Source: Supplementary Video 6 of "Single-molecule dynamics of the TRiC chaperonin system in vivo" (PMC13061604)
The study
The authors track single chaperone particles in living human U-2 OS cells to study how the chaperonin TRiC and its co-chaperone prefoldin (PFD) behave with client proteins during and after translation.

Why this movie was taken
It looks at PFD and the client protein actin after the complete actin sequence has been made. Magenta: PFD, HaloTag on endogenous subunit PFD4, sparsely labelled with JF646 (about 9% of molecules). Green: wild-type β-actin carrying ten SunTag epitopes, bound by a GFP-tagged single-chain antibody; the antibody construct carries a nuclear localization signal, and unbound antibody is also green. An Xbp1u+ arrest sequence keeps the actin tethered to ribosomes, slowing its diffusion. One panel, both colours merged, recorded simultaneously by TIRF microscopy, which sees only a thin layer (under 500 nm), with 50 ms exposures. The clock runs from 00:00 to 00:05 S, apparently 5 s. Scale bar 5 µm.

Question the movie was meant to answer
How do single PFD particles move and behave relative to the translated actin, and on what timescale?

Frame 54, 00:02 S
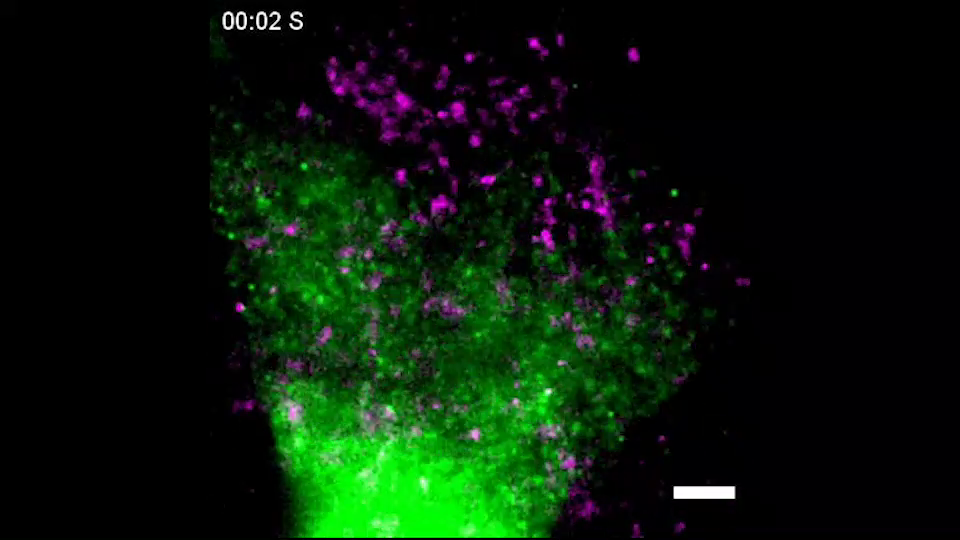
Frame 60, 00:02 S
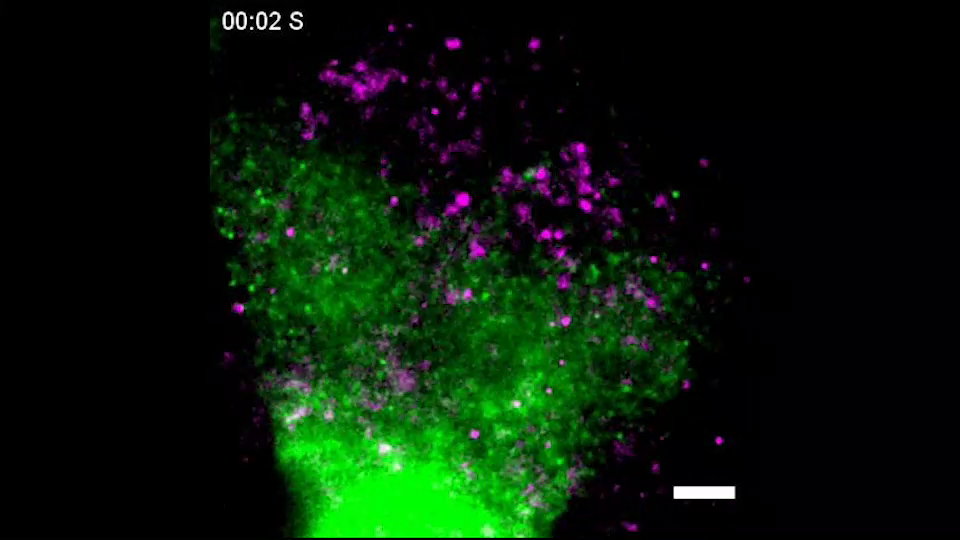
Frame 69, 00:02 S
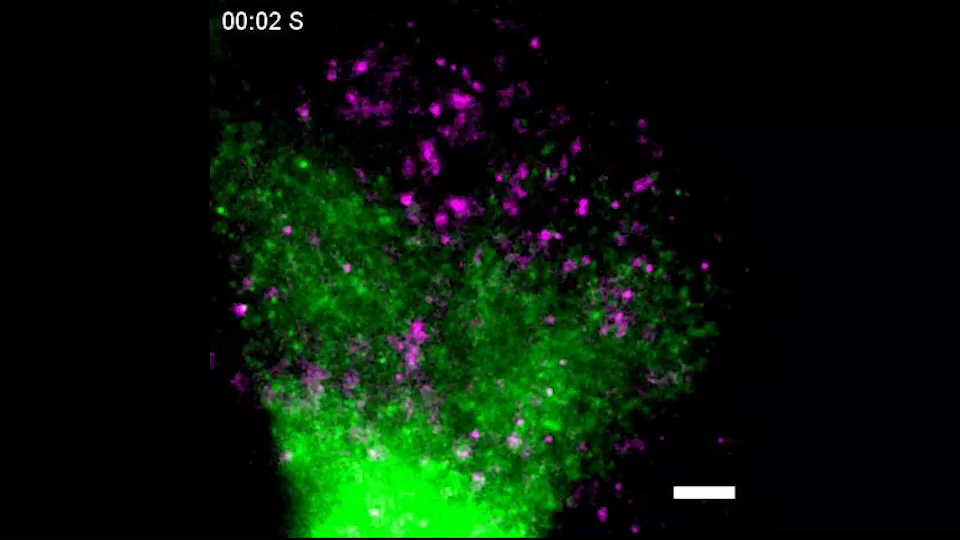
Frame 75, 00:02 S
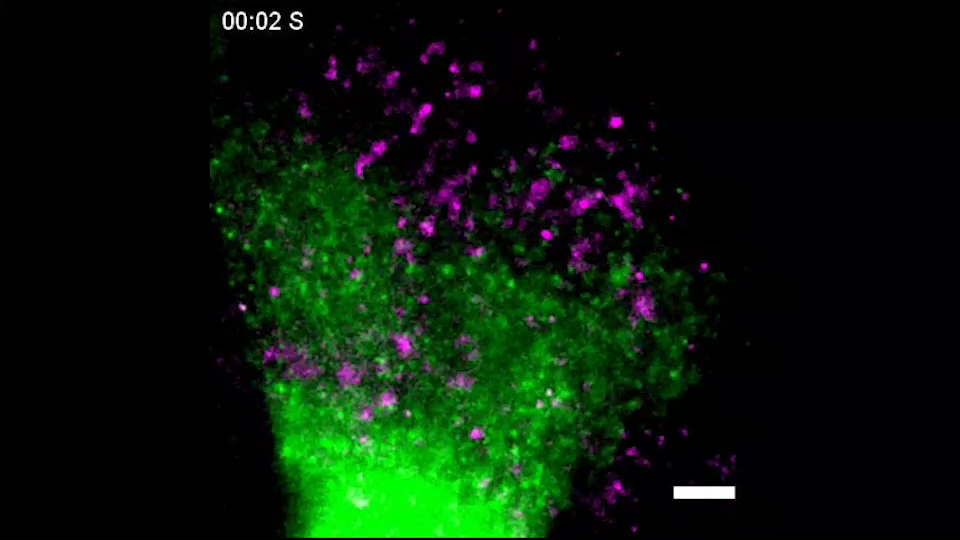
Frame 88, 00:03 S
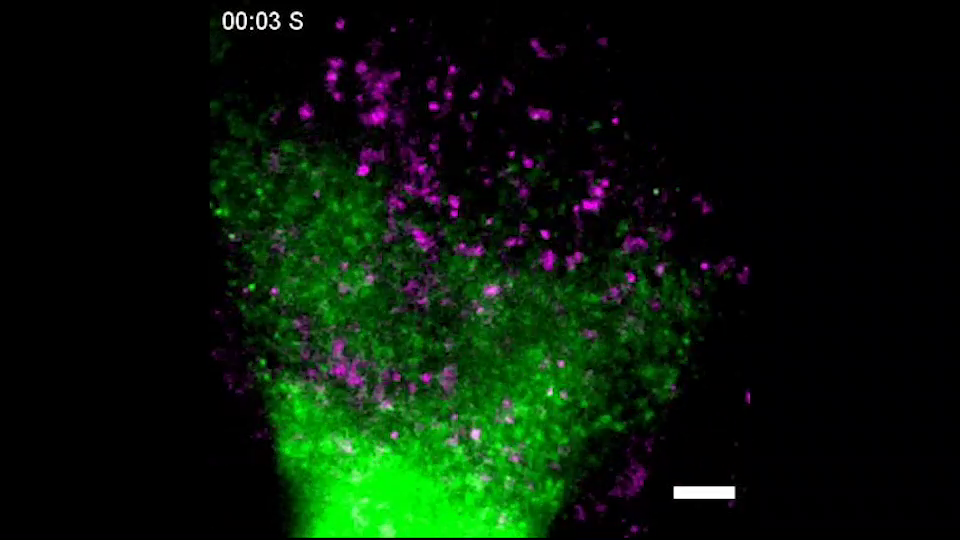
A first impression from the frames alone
One edge site carries PFD plus antibody signal in three separate episodes. Frames: an antibody punctum gains PFD shortly before frame 54 and keeps it about 1.1 s. It then stays visible without PFD, regains PFD around frames 97-101, and parts from it again. A PFD about half a micrometre farther out then stays nearby, and the spot carries both signals again around frame 115, with PFD still there at the end. On the contact sheets all three episodes lie within roughly half a micrometre. Known: PFD is a holdase, and arrested ribosomes should keep actin from moving away. Inference: one tethered actin, or several on one polysome, may be probed repeatedly by PFD, with a nearby particle able to rebind. The third episode is the new part, because the notes treated the late held PFD as a separate weaker candidate. Dye blinking, two neighbouring actins or a sticky edge site could give the same record.

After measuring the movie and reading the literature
Authors' own repeat prefoldin-actin site, found again
A spot at the edge of one cell where a prefoldin particle meets tagged actin and a prefoldin later returns is real, but it is the very spot the authors boxed in a figure and enlarged in another video as repeated binding; the third "meeting" reported here lies about 0.8 µm away from that actin spot.

The controls that would settle mechanism (blinking on fixed cells, a non-client SunTag at such a site, two-colour prefoldin) are not available. What follows is one site in one recording.

At the left edge of this cell an antibody-labelled actin punctum sits almost still at (243,307). A prefoldin particle joins it at frame 51 and stays to frame 79, which is 23 unique exposures or 1.15 s. For most of this time it lies about 0.2 µm off the punctum, and at the end on top of it. Prefoldin then drops below my threshold within 0.5 µm for 0.55 s. The stretched Video 10 shows weaker prefoldin signal nearby in several of these frames, so this gap is not clean. A prefoldin returns for 0.3 s (frames 94-100) and then parks about 0.8 µm away.

Two of three claimed episodes are therefore at one punctum. The third is not. At frames 115-121 green rises at the parked prefoldin, in six consecutive exposures, while the original punctum is still visible separately at frames 115-116. At frame 115 it exceeds the green at all 701 bright reference prefoldin spots; the later five frames do not individually. It is a different, brief antibody signal of unknown identity.

The long stay is uncommon: 2 of 43 puncta have one of half a second or more, and 1 of 43, this one, has a second stay of 0.3 s or more. Chance is not negligible: about 10% of edge-like positions have such a stay, and 2.3% of random positions have two stays of 0.3 s or more.

The source paper already owns this site. Video 10 registers onto it at one time lag, with matched frames correlating at 0.85 and mismatched ones at 0.14 over 71 frames. The box in Fig. 2c lies on the same punctum. ED Fig. 8c shows the sequence as bound 1.30 s, off 2.60 s and bound again 0.60 s, the second binding falling after this movie ends. The text describes confinement and rebinding, and three prefoldin cycles on a co-translational site.

What remains is a caution about that one example. Its published off interval contains a dimming of prefoldin, a 0.3 s return below the paper's 0.5 s rule, and the later separate green signal. The dimming has the duration reported for blinking of a related JF646 dye. Whether one prefoldin stayed or another arrived cannot be told here. The observation is partly right, the interpretation is plausible and is the authors' own, and the added third episode does not hold.

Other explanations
1. JF646 dark state, one PFD staying put. For: JF646-BAPTA on HaloTag has dark-state constants of 156 and 650 ms in intact cells (PMC13192893), the scale of the 0.55 s gap; signal dims and recovers within episode 1 (frames 71-74). Against: weaker nearby PFD in the gap; JF646 itself not measured. About 0.3 for the gap.

2. A different PFD arrives for episode 2. For: no continuous track above threshold. Against: two stays of 6 frames or more are uncommon (1 of 43 puncta, 2.3% of random positions). About 0.4.

3. Random encounter. Unlikely for episode 1 (5-10% of positions have one such stay); possible for episode 2, since 130 of 1,500 random positions have a stay of 6 frames or more.

4. Sticky or immobile edge site. Punctum SD is near localization error and the late PFD is almost static. Not excluded; needs a non-client control.

5. Episode 3 as compression ghost or background. Frame 115 exceeds all 701 reference spots; the other five frames lie within the reference range singly, though six in a row against 3 of 80 earlier frames argues for a real, brief, separate green signal. That it is actin is untested: unbound antibody is also green.

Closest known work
PMC13061604 (opened): nearest; same site and same recording published as successive PFD binding. Different: the first reader's episode 2 is a sub-threshold contact and episode 3 is 0.8 µm away; the paper's second "on" comes after this movie ends. Left as new: only an annotation of what happens inside the published off interval at this one site.
PMC13571230 (opened, passages): 2026 review restating the source result.
PMC13192893 (opened, passages): blinking of JF646-BAPTA on HaloTag; different dye variant and target.
PMC10837153 (not opened; abstract in search only): TRiC-PFD-PhLP2A cycle by cryoEM and biochemistry.

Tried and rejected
Same punctum in all three episodes: rejected, the third is about 0.8 µm away.
Compression ghost for episode 3: rejected for frame 115 against 701 spots; for the other frames only the run of six, against 3 of 80 earlier frames, speaks against it.
Duplicate frames inflating durations: removed.
Chance occupancy: 43 puncta and 1,500 random positions.
By-eye alignment of Fig. 2c with the movie was ambiguous for some panels; the registration of Video 10 settled it, though exact-lag best match held in only 39 of 71 PFD frames.
Per-frame readout of Video 10 is saturated and peak-picking noisy; used only for the clock, weak gap signal and late return.
Not run: blinking, non-client and two-colour controls (no data).

